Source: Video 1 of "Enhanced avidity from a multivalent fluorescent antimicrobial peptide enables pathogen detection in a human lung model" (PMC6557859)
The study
The authors make a three-branched, NBD-labelled version of the peptide ubiquicidin (UBI 29-41) and test whether it labels bacteria, in culture and in whole lungs, using optical endomicroscopy (a thin imaging fibre passed down a bronchoscope).

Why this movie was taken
The label printed in the last frame reads "PKH Labelled MSSA", i.e. methicillin-sensitive Staphylococcus aureus stained with the dye PKH before use. This matches the paper's positive control, in which such bacteria are instilled into a segment of a ventilated ex vivo sheep lung kept at 37 °C, so the signal comes from the PKH stain and not from the peptide probe. Single green channel, 488 nm excitation, Cellvizio system with an S-1500 fibre in the distal lung. Scale bar 50 µm. Frame interval and total time are not given. The file's caption is only "Video 1"; whether other conditions appear between the first and last frames is not known.

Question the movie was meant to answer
What do bacteria that are already fluorescent look like in the distal lung when imaged through the endomicroscopy fibre?

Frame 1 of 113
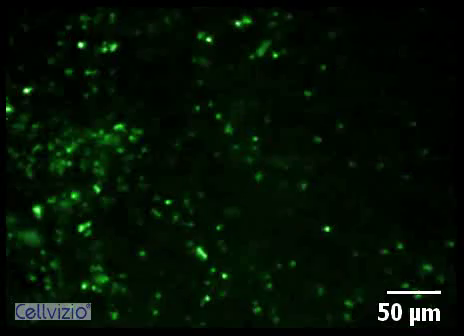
The system is the distal lung, where thin alveolar walls, supported by elastin, enclose air spaces lined with fluid and patrolled by macrophages. In life, ventilation stretches these walls, while macrophages and surfactant proteins help clear inhaled bacteria. This ex vivo sheep lung has no circulation to recruit fresh neutrophils. If the closing label applies here too, the instilled cells are *Staphylococcus aureus*, cocci about 1 µm across that divide in several planes and often stay together in clusters. PKH dye inserts into lipid membranes, so it reports where stained material lies, not whether the bacteria are alive or have bound the peptide.

This opening picture nearly duplicates the file's last frame, so it is a copied still and not the starting state. It shows bacteria spread through the imaged segment as many separate points, crowded on one side and sparse on the other, as uneven delivery in liquid would leave them. Most points span several micrometres, larger than one coccus; fibre blur enlarges them, so single cells and small clumps cannot be told apart. The brighter, elongated spots are probably clumps or dye aggregates. A hazy patch roughly 20 µm wide could be a deeper clump or a macrophage, possibly with ingested bacteria. Elastin, which normally autofluoresces at 488 nm, forms no clear strands here, so the alveolar walls cannot be placed. One frame cannot show whether the bacteria are attached or drifting.

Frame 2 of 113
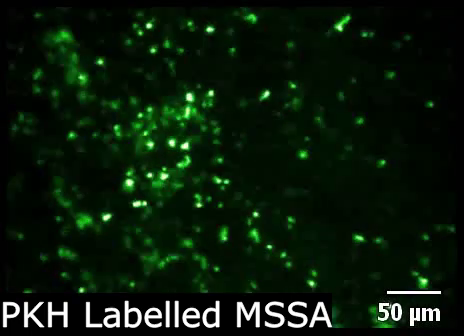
The recording proper begins here, so nothing about motion or growth can be read from the change since the opening still, which belongs to the end of the file. The bacteria form a crowd of bright points and clumps in one part of the segment, with isolated points and a slanted, elongated clump scattered through the sparser part. *S. aureus* has no flagella, so any displacement in the frames that follow should come from lung stretch with ventilation, fluid flow or movement of the fibre.

The arrangement fits bacteria left unevenly by instilled liquid: dense where the fluid pooled, thin elsewhere. Some stained material follows curved bands about 40–50 µm long, possibly bacteria lying along alveolar walls or in mucus, or elastin autofluorescence; persistence with the tissue would help decide. The darkest area lies between the largest curved band and the crowd, and may be an air space. The label now on screen supports the identification as PKH-stained MSSA.

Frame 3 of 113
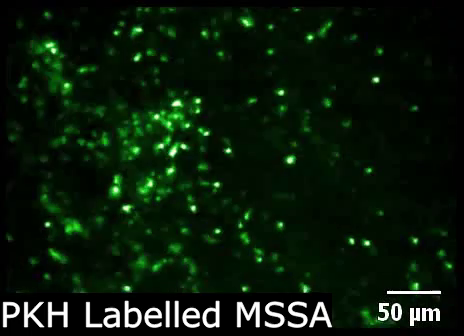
The bacteria now move as one sheet, so the lung surface or the liquid lining it is probably shifting beneath the fibre, rather than the cells drifting independently. Many points can be paired this time: crowded cells, isolated cells and hazy patches are all displaced in nearly the same direction while largely keeping their arrangement. The displacement is about 15 µm at one edge and nearer 7 µm at the opposite edge. Tissue stretch or rotation could produce this gradient, although line-by-line scanning during movement can also shear the pattern.

The curved bands travel with their neighbours, which fits bacteria held on alveolar walls or in mucus, but does not exclude elastin autofluorescence. Shared motion does not prove attachment either, because a moving liquid film would carry suspended cocci together. A few points appear or change brightness without a clear partner, probably as clumps tilt or shift in depth; nothing indicates growth or killing.

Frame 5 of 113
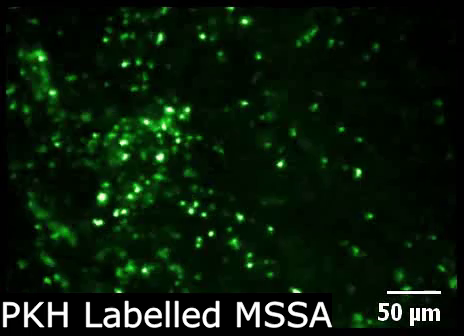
The bacteria are still being carried past the fibre with the lung surface or its liquid lining, but already more slowly, while some seem to shift in depth. The crowded group, the hazy patch beside it and the long curved band drift in nearly the same direction, about 9–14 µm over two steps; the second step is shorter than the first, and both are about half the one before. The band keeps its course and its place among neighbouring bacteria, which strengthens the case that this stained material lies on a wall or in cohesive mucus, although elastin autofluorescence remains possible.

Individual bacteria or clumps change more than this framework. Several isolated points fade, others brighten without a clear earlier partner, and one bright clump below the crowd, two-lobed in frame 2 and single in frame 3, shows two spots about 7 µm apart again. This is not division: the same clump was double before, *S. aureus* needs tens of minutes to divide, and daughter cocci start side by side, about 1 µm apart. More probably, a clump tilted, or its two parts crossed gaps between fibre cores. Fading therefore cannot be read as killing, nor brightening as growth.

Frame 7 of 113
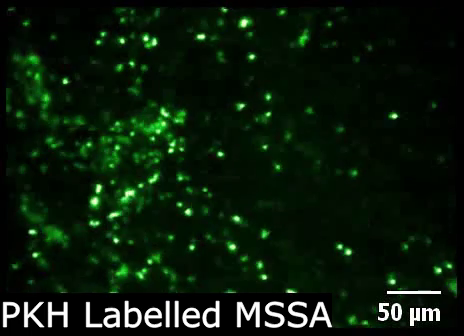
The lung surface, or the liquid lining it, is still sliding under the fibre, but more slowly: most traceable bacteria move roughly 3–9 µm over two steps, against 9–15 µm before. The hazy patch, curved band and crowd shift in the same general direction, keeping their layout. A large clump and its neighbour stay about 12 µm apart as the neighbour brightens, so they probably share a wall or cohesive film. This slowing could be a phase of ventilation-driven movement, or the fibre settling.

Other bacteria come and go within this framework. Several bright points in the crowd are lost, leaving a finer, hazier texture, while isolated points appear in the sparse region. Probably clumps tilt or shift in depth, or loosely held cocci are swapped by flow; PKH cannot show death. The pair 7 µm apart noted earlier now looks like one elongated spot, further evidence against division. No macrophage can be identified, and no engulfment is visible.

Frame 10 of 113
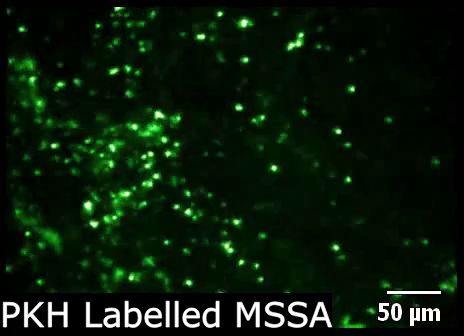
Two groups of stained bacteria now separate by their motion. Most still ride slowly with the lung surface or its liquid: the elongated clump, hazy patch and large clump drift together by about 4–9 µm over three steps. A few bright points do not move at all, including one just below the large clump, though their surroundings slide past. These are probably bacteria stuck to the fibre face, which touches the tissue, since an object on the lung should move with it; unevenly sensitive fibre cores could also mimic this.

In the crowd, haze has sharpened into separate points again, so the earlier loss was probably a change of depth or tilt. The hazy patch now runs into a strip about 50 µm long, which suits a wall, elastin or mucus better than a single macrophage. The large clump's neighbour, which I said probably shared its wall or film, is no longer distinct, so that inference is weak.

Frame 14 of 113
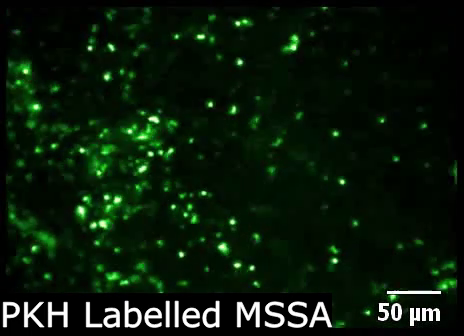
The lung surface, or its liquid lining, keeps creeping under the fibre without reversing, carrying most bacteria and the band about 4–8 µm over four steps, roughly the earlier pace. The stained point below the large clump stays put, as does another at the crowd's edge, which strengthens the case for bacteria stuck to the fibre face. A moving string closes on the lower fixed point from about 15 to 9 µm, which is passive transport, not bacteria gathering. A spot about 12 µm above the large clump brightens and keeps its spacing, so a shared surface or film is again plausible.

Elsewhere a travelling pair about 10 µm apart swaps brightness: tilt or depth could do this, as could micrometre-sized cocci crossing gaps between fibre cores, so flicker is not exchange of cells. A haze about 20 µm wide persists within the crowd, possibly deeper bacteria or a macrophage; uptake cannot be judged.

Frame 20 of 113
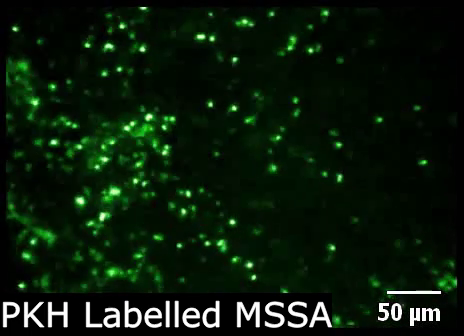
The lung surface, or its liquid lining, reverses for the first time. The opening stroke dies away, carrying the large clump only about 4 µm over three steps; it turns at about frame 17 and travels roughly 11 µm back the other way over the last three. Ventilation could do this, as could elastic recoil of tissue that the fibre face had dragged; steady one-way flow would not. The curved band, about 40 µm away, turns at the same time but moves only 4–5 µm, so the two do not share a rigid support. The wall may be stretching, or the clump may ride in a faster-moving film.

The string that was closing on the lower fixed point merges with it into one bar, then its bright part is carried back toward the crowd by the return stroke, leaving about 11 µm between them. The contact therefore caused no lasting adhesion. In the sparse region, two isolated points and a pair also hold still while neighbours move, consistent with bacteria stuck to the fibre. The crowd's haze repeatedly breaks into points and blurs again, probably through small depth changes.

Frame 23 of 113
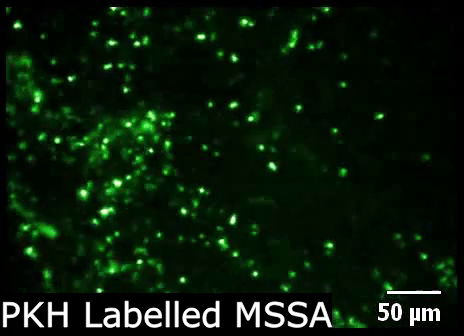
The return stroke continues, and it is already slowing: the lung surface, or its liquid lining, carries the large clump back about 3 µm in the first step and 2–2.5 µm in each of the next two. The curved band goes back with it but covers only about 5 µm in all. A spot near the large clump reappears and keeps about 10 µm from it, as a shared wall or film would require.

In the crowd, haze draws out into a strand tens of micrometres long with bacteria along it, possibly a wall or mucus. The curved band's end looks smooth rather than beaded, which suits elastin, or PKH transferred to host membranes, better than a row of cocci.

Several points in the sparse region hold still, still consistent with bacteria stuck to the fibre. The lower "fixed" point, however, or a replacement, now lies about 4 µm onward in the return direction, so its adhesion is less certain than I said.

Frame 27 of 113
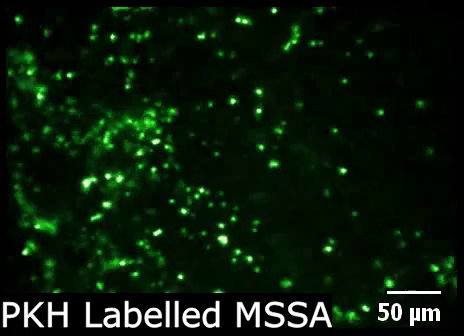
The lung surface, or its liquid lining, keeps creeping the same way, and the last surge has not died out: the large clump travels about 10 µm over four steps, mostly 2–3 µm each with one near-pause. The curved band again covers only about 5 µm. Among bacteria in the sparse region, several points hold still beside others that move 2–4 µm, so the mismatch occurs between close neighbours. Stretch alone would not easily do that; bacteria in a sliding film beside others stuck to the fibre or tissue probably would.

The large clump catches up with its slower neighbour, closing from about 10 to 5 µm until they look joined, so my claim that they kept a fixed spacing on a shared support was wrong. Nearby, one bright spot dims, returns, and then appears as two about 10 µm apart, too wide for division.

The curved band now reads as a continuous arc beside a dark gap some 50–60 µm wide, possibly an alveolar wall bordering its air space.

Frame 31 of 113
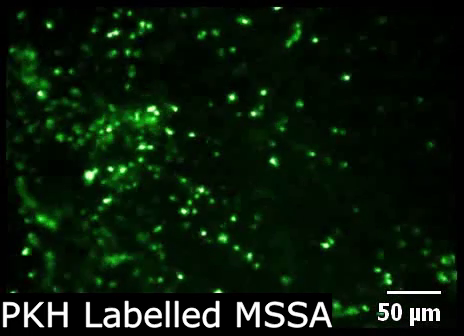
The lung surface, or the liquid lining it, is still creeping the same way, but more gently: the large clump travels about 6 µm over four steps, roughly 1–2 µm each, and the curved band about 4 µm. Several bacteria in the sparse region, and a clump below the band, hardly move, so the divided motion persists. The large clump and the neighbour it met remain together, probably tangled or sharing a film.

The spots about 10 µm apart blur into a bar, dim into haze and re-form at nearly the same spacing further along. Tilt, depth or fibre sampling explains this better than bacteria joining and separating.

The curved band stays smooth while a point at its end comes and goes, consistent with a wall holding loose bacteria, and its dark gap persists. A round haze about 15 µm wide, macrophage-sized, shows in the crowd but soon breaks into points, so overlapping bacteria are likelier; no uptake is visible.

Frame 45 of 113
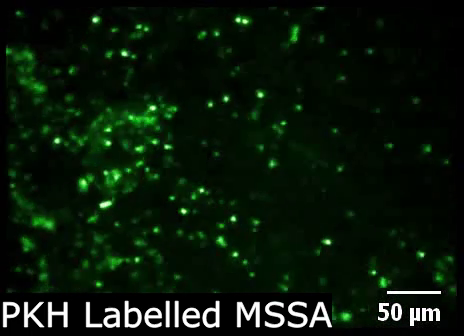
The return stroke runs out, and the lung surface, or its liquid lining, reverses again into the direction of the opening frames. The large clump first goes on as before, another 7–8 µm in ever smaller steps, and sits almost still by frames 38–40; it then swings the other way and covers about 16 µm in the last five frames. The curved band turns with it, over about 6–9 µm each way, and the distant elongated clump also turns. This is the second turn, after about 23 frames of return stroke. A slow decay to a standstill followed by a brisk restart suits ventilation, or elastic recoil of tissue dragged by the fibre, better than one-way flow.

One stained point below the crowd keeps its place through both strokes, which strengthens the case for bacteria stuck to the fibre face. The curved band swings to a flatter angle after the turn, so its wall or mucus is probably deforming.

A patch about 20 µm wide beside the large clump stretches into a strip, then rounds up again. It could be a bacteria-laden macrophage or a mucus-bound cluster; no cell outline or uptake is visible.

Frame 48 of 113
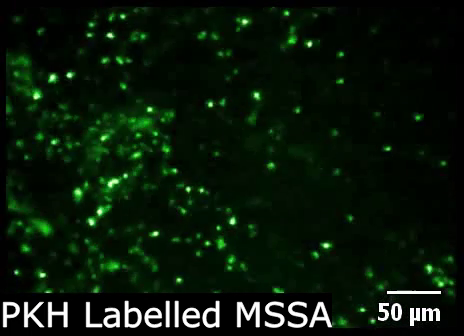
The lung surface, or its liquid lining, continues the forward stroke without a new turn. The large clump travels about 10–12 µm over three nearly even steps of 3–4 µm. The curved band moves only about 4 µm, and several bacteria in the sparse region shift 2–3 µm or less. Unequal drag, with bacteria in a sliding film beside others held by tissue or the fibre face, probably explains this better than rigid transport.

The patch beside the large clump brightens, breaks into points, then draws out into an oblique strand about 35–40 µm long. An intact macrophage is unlikely to come apart this way so quickly, so I now favour bacteria caught in mucus or along a wall over the macrophage I suggested.

Just below, a bright bar of stained material closes from about 18 to 12 µm on a spot that barely moves but brightens. This is passive approach to a slower or attached clump; brightening probably reflects depth or tilt, not growth.

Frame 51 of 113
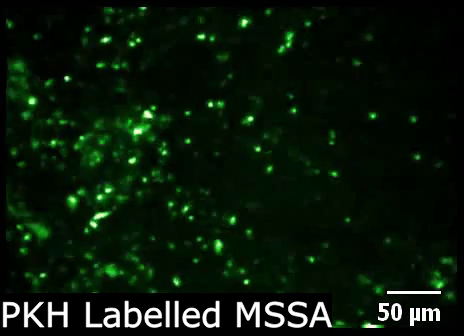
The lung surface, or its liquid lining, carries most bacteria onward in the forward direction, but the stroke is easing. The large clump travels about 4–5 µm in the first step and 2–3 µm in each of the next two, while the curved band covers only 4–5 µm in all. Several bacteria in the sparse region, including a pair 10 µm apart, hold still, so the divided motion persists.

The oblique strand breaks into separate points at once, so it was more likely a passing alignment of bacteria than the cohesive mucus I favoured. Below it, the stained bar keeps closing on its slower neighbour, from about 13 to 10 µm, until they almost touch; this is still passive crowding.

In the sparse region one point fades as a faint spot about 22 µm away brightens. That spot was already visible, so depth or tilt explains this better than a jump. A rounded haze 15–20 µm wide persists within the crowd while drifting, and could be a macrophage or deeper bacteria; uptake remains unproven.

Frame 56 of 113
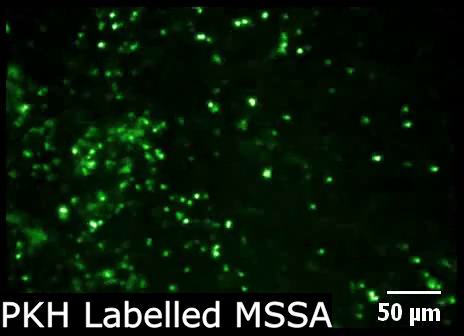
The forward stroke persists instead of dying away as the last note suggested: the lung surface, or its liquid lining, carries the large clump another 13 µm or so, in steps of about 2–4 µm, with no turn. The smooth end of the curved band moves only 6–7 µm, so bacteria still travel unequally.

The stained bar reaches its slower neighbour and the two become one compact spot where the neighbour already lay. They may have lodged together or merely overlap in projection. In the sparse region, the stationary pair closes from about 10 to 6 µm because one member starts moving while the other holds, as expected if one is more firmly attached.

The rounded haze in the crowd resolves into separate points, favouring overlapping bacteria over the macrophage I considered. Meanwhile two bright clumps above it fade into haze within one step, too abruptly to suggest killing; a depth or tilt change is likelier.

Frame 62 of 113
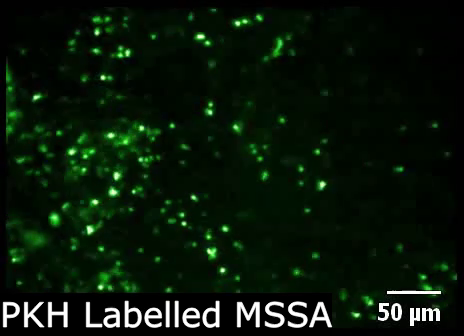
The lung surface, or its liquid lining, carries most bacteria further in the same direction without a turn, but the stroke is weakening: the large clump travels about 10 µm over six steps, up to 2–3 µm at first and nearer 1–1.5 µm later. The smooth end of the curved band, now a hazy patch some 20 µm wide, barely shifts, so the clump closes on it from about 34 to 24 µm. Unlike other hazes, this patch does not break into points, which suits anchored or deeper host tissue, or possibly a macrophage, better than loose cocci. The bacteria are probably sliding over it in a film.

A bright clump beside the large one covers only about 5 µm, and a few points beyond the crowd hold still, possibly on the fibre face.

In the sparse region, one bright point fades out as a neighbour already present about 20 µm away brightens. Depth or tilt explains this better than a jump, and neither change shows killing or growth.

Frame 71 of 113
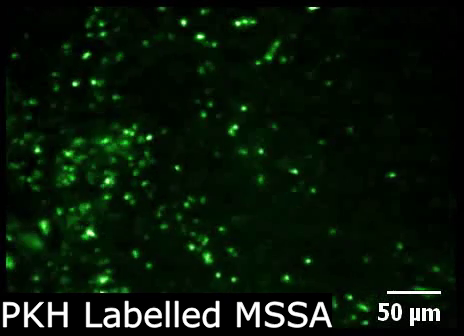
The lung surface, or its liquid lining, is still in the same slow forward stroke, with no reversal: the large clump creeps about 11 µm over nine steps, mostly 1–2 µm each, slowing slightly at the end. The bright clump beside it covers only 3–4 µm, so the gap between them widens from about 35 to 42 µm, as expected for bacteria in a sliding film beside others held more firmly.

The large clump closes on the smooth hazy patch from about 25 to 18 µm. This follows the general drift, so it is no sign of a macrophage drawing bacteria in. The patch stays an unbroken oval but moves about 4 µm, so "anchored" was too strong. Deeper tissue or a macrophage remains possible.

Beyond the crowd, two bright points hold still while the elongated clump nearby slides about 7 µm, consistent with bacteria stuck to the fibre face. In the crowd, one bright clump dims and returns about 15 µm from the same companion, so its fading was probably depth or tilt, not bacterial loss.

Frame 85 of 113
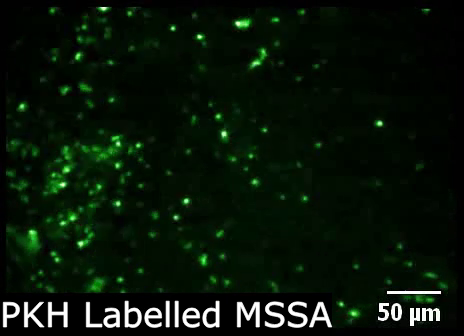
The forward stroke continues without a turn: the lung surface, or its liquid lining, carries the large clump about 12–14 µm over fourteen steps, at a steady creep of roughly 1 µm per step. The elongated clump slides a similar distance, while a bright point near it and one at the far sparse edge hold still, again suiting bacteria stuck to the fibre face.

The smooth hazy patch shifts no more than a few micrometres, so I leaned too far from "anchored" last time. The large clump reaches its rim and overlaps it, but this is drift and projection; a deeper macrophage remains possible, and no uptake can be inferred.

The bright clump beside it opens into two spots about 9 µm apart, then the upper one dims. A clump tilting or coming apart explains this better than division. Far out, a faint point drifts about 12 µm and brightens late, probably as its depth or its alignment with a fibre core changes, not by growth.

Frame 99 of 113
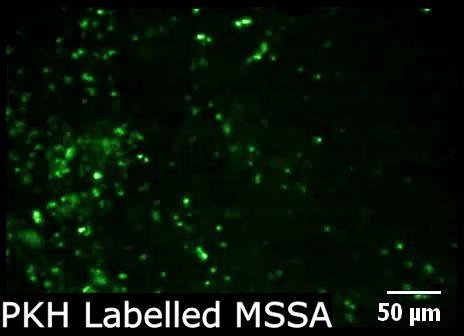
The long forward stroke stops within about two steps, and at frame 87 the lung surface, or its liquid lining, reverses for the third time. The clump overlapping the smooth hazy patch is drawn back the way it came, about 18 µm in shrinking steps, leaving their centres about 20 µm apart, up from roughly 10 µm. The patch shifts only a few micrometres and stays a smooth oval. The clump's clean withdrawal argues against it having been engulfed or firmly bound there; the patch could still be deeper tissue or a macrophage.

Transport remains uneven. A bright clump low in the crowd goes back about 12 µm and the elongated clump about 8 µm, while two bright sites near the latter hold still, still consistent with bacteria stuck to the fibre face.

A bright isolated point in the sparse region fades within the first few steps, then shows again for a few frames about 10 µm back along the return stroke before dimming once more. It is probably the same bacterium or clump blinking as it crosses gaps between fibre cores, so its fading is neither removal nor killing.

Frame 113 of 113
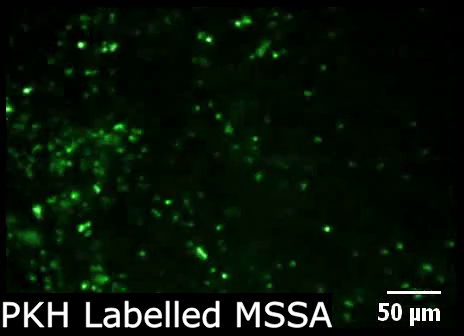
The lung surface, or its liquid lining, finishes its return stroke and reverses for the fourth time. The large clump goes back about 13 µm with shrinking steps, stands still near frames 108–110, then swings forward again about 8 µm in the last three. The three-lobed clump low in the crowd follows the same timing, about 8 µm back and 5 µm forward. This return lasts about 23 frames, like the earlier one, and turns of each kind now lie about 70 frames apart. Such regularity strengthens the case for ventilation over one-way flow, though inflation and deflation cannot be assigned.

The smooth patch shifts only about 3 µm and partly returns, so it is probably held by tissue. The bright bar below the crowd also moves about 3 µm back and 2 µm forward in the same rhythm, so it rides on slower tissue and is not stuck to the fibre face.

The low clump's lobes rearrange, and isolated points flash and vanish, probably through tilt, depth or gaps between fibre cores. The whole field is also dimmer than in the early frames, probably from bleaching or a change of depth; this cannot be read as killing. To the end, PKH-stained MSSA appear as bright points and clumps, carried passively, with no demonstrable growth, killing or uptake.

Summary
Instilled *S. aureus*, carrying PKH in their membranes, are moved passively to and fro as lung surface, or its lining liquid, slides beneath the fibre. The frame interval is unknown, so times are frame numbers. Frame 1 is a copied end frame; the sequence starts at frame 2.

The strokes alternate. From frame 2 the field drifts one way, fast at first (about 13 µm in one step) and then ever slower, until it turns at about 17. It goes back until 40, forward again slowly until 87, back until 110, and forward at the end. Both return strokes last about 23 frames, and turns of the same kind lie about 70 frames apart. Ventilation would explain this best, with elastic recoil of tissue dragged by the fibre as an alternative; at the 12 frames per second used elsewhere with this kind of instrument (PMC5755507) 70 frames would be about 6 s, but only one full cycle is seen. The strokes do not cancel: the crowd ends about 25–40 µm to one side of its place one cycle earlier. Points flicker throughout, and mean brightness falls by more than a third after frame 10, probably from bleaching or a depth change. No growth, killing or uptake is demonstrated.

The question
Already fluorescent bacteria look like many bright points, short bars and irregular clumps on a dark background, crowded in one area and sparse elsewhere. They ride with tissue or liquid and blink from frame to frame. Labelled *S. aureus* imaged by fibre elsewhere also twinkle, as they move between fibre cores and in and out of focus (PMC5755507). Frames 10, 31 and 56 show the appearance well; the turns near 17, 40, 87 and 110 show the motion. The movie answers the question clearly for general appearance, but only partly for identity. Identification rests on the label: fibre blur hides single 1 µm cocci, and dye aggregates, autofluorescence or stained host material could contribute. The paper's probe-only control recording shows mainly continuous strands and patches, unlike this field of points, but it is not a PKH control, so not every spot can be called a bacterium. Nothing here tests the peptide probe.

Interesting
1. Two bright sites near the elongated clump stay within a few micrometres from frame 5 to the end, through all four turns, while that clump moves 30–45 µm. They are probably bacteria stuck to the fibre face (fairly confident). The bar below the crowd is not an example, because it follows the strokes. Withdrawing the fibre and imaging it in clean saline would test this.

2. In the return stroke from frame 17 to 40 the large clump travels about 44 µm, but the crowd, the curved band and the elongated clump only about 20–25 µm. This could reflect tissue strain plus a sliding liquid film (moderate confidence). Pausing ventilation, recording airway pressure and adding a second label for elastin would separate them.

3. A smooth patch, the end of the earlier curved band, persists beside the crowd without breaking into points. A clump drifts onto its rim by frame 87 and is then drawn back off it, so it was not held there. The patch could be elastin-rich wall, dye-stained host membrane or a macrophage (low confidence). Macrophage labelling, a bacteria-free control and confocal sections of the same segment would distinguish these.

